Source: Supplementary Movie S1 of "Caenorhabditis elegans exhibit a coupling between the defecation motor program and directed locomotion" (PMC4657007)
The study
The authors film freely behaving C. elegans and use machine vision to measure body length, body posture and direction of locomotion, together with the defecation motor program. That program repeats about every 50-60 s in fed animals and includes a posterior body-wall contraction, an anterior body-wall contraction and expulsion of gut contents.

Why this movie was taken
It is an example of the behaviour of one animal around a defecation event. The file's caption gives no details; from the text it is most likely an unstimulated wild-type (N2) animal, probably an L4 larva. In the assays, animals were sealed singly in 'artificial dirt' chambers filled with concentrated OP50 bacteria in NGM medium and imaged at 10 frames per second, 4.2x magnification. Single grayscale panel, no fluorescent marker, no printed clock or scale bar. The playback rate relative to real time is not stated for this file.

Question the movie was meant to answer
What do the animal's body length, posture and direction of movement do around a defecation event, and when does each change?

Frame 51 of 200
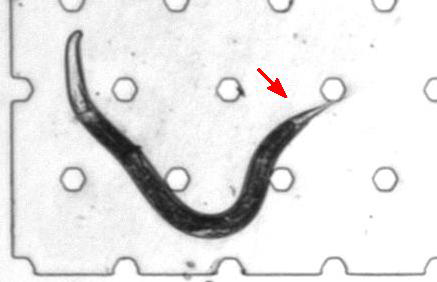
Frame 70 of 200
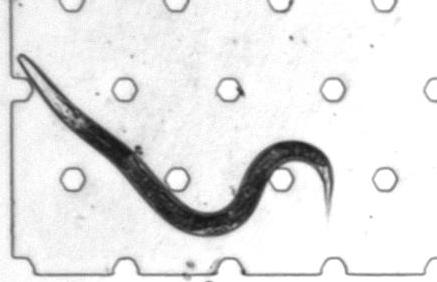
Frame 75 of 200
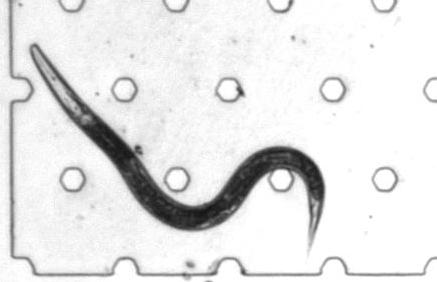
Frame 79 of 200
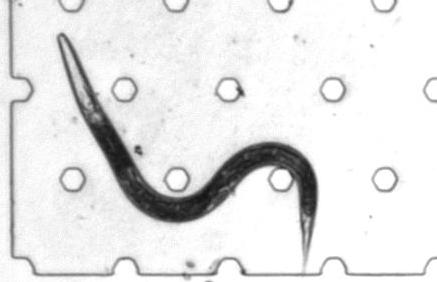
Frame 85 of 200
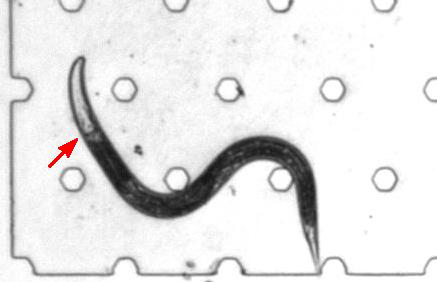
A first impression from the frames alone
The reversal starts at the tail, after the posterior contraction peaks and before the anterior contraction. Seen: while the rear is still short, the tail bends to one side (57-70). This is the same side that bears the pale mid-body patch, so it is probably ventral. The trunk then slides tailward with headward-moving bends, and the head is drawn back only from about 72-75, before the anterior contraction near 81. Known: A-type motor neurons drive backward waves, and the gut program recruits posterior muscle. Inference: uneven release of the posterior contraction, or feedback from it, could help seed the backward wave. A single event could also be chance.

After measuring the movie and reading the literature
Worm's gut-clearing reversal starts at the tail
In the one bowel-clearing event filmed, the worm's tail curls to one side as the rear squeeze eases, then the trunk and head move backward before the front squeeze, a sequence the source paper and its movie legend already describe.

What could not be tested comes first: the movie holds one defecation event in one animal, there are no other movies, and nothing here reports calcium or neurons. No cause can be shown from these pixels, and the paper's genetics go against the posterior bend as a required trigger.

A feeding worm clears its gut by squeezing first its rear and then its front. In this one event the reversal between the squeezes does begin at the tail. The rear gut is shortest, 0.80 of its length, at frame 51. The tail then turns from -11 to +101 degrees over frames 57-72 while the rear is still short, and the bend is also plain in the gut alone, away from the faint tail tip. The rearmost gut slides backward from 57-64 and the front from 73-82, in that order under all nine measurement settings. The front of the gut shortens only after 80.

Some measurements cut the claim down. The front half does not start in strict tail-to-head order, and at the strictest threshold its start is level with the anterior contraction. Sideways swing inflates the earliest tail values. The rear was already curved to the same side. A later, smaller bend was followed by no reversal. The curl is not a tail springing off a post, which here takes one frame, not fifteen.

None of the main sequence is new. The movie's legend says the posterior muscles contract symmetrically and relax asymmetrically as backward motion is initiated, and that the anterior contraction ends it. Figure 2 averages 28 animals and shows posterior bending and backward motion peaking together about two seconds after the posterior contraction.

The mechanism is there too. The authors state the model in which the bend triggers the wave and find it inconsistent with egl-8 and inx-16 mutants. The pbo-4 test the first reader requests was done: reversals fall but stay above baseline. That leaves room for a contribution, but the mutation also removes proton signalling. Figure S5 adds a point against uneven release as the only source of the bend, since pbo-4 worms still show a posterior-angle peak. Elsewhere, touch-neuron feedback matters under nicotine, and posterior A-type neurons are local oscillators for backward waves.

What remains unreported is the side of the bend, probably ventral here, and the segment-by-segment times. With a count of one, neither is a finding. The observation is confirmed, the interpretation only partly supported, and the interest low.

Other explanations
1. Bend or contraction feedback seeds the wave (first reader's inference; the paper's 'simple model'). For: the bend leads trunk sliding by roughly 1-2 s in 1 event; pbo-4/5 mutants fall from about 0.46 to 0.18-0.25 reversal fraction (read off the plot); under nicotine, coupling needs touch neurons and is strongly reduced in egl-8. Against: pbo mutants keep some elevation and also lose proton signalling; egl-8 result; nicotine coupling survives DVA ablation and trp-1, trp-2, trp-4 loss; a smaller bend at 153-169 gave no reversal. Contributor 0.25; required trigger 0.05.
2. The bend is the first part of a normal backward wave from posterior A-type neurons. For: they are local oscillators, DA9 most active; a bend persists in pbo-4 without the contraction. Against: timing follows the defecation cycle; AVA silencing only mildly lowers the peak, though hyperpolarising AVE lowers it strongly. Not separable here; 0.4, not exclusive of the main explanation.
3. Passive release from, or touch of, a post. For: tail lies against a post until about frame 55. Against: gradual turn versus one-frame snap; averages. 0.05.
4. Chance spontaneous reversal. For: one event only. Against: only trunk reversal in the movie, at the expected phase; backward fraction 0.12 baseline versus about 0.46. 0.1.

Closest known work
PMC4657007 (opened; the source): same movie, same sequence, same hypothesis and its genetic test. Left as new: only the landmark onset times and the side of the bend, in 1 event.
PMC12507281 (opened, passages): nicotine strengthens defecation-linked reversals through touch receptor neurons and AVA ACR-16; onset mainly during the posterior contraction. Same coupling, but drug-treated, and earlier onset than here.
PMC7347390 (opened, passages): averages around defecation in 30 animals show stereotyped posture and locomotion changes, citing the source.
PMC5780044 (opened, passages): A-type neurons as local oscillators for backward waves; no defecation link in the passages read.
PMC9120479 (opened by keyword): the one passage returned describes tracking only; nothing on reversals.

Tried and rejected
The first midline was pulled toward posts, so the background was repaired and the fit redone. Whole-body length was not used for timing because the tail tip is faint and arrows cover it. Nine smoothing/threshold settings kept tail before front but did not keep a strict tail-to-head order, so that claim is dropped. Gut-only angle repeated the bend without the tail tip; its strict 4-SD onset is later, 64, because its baseline was drifting. Passive release was rejected by the gradual turn.

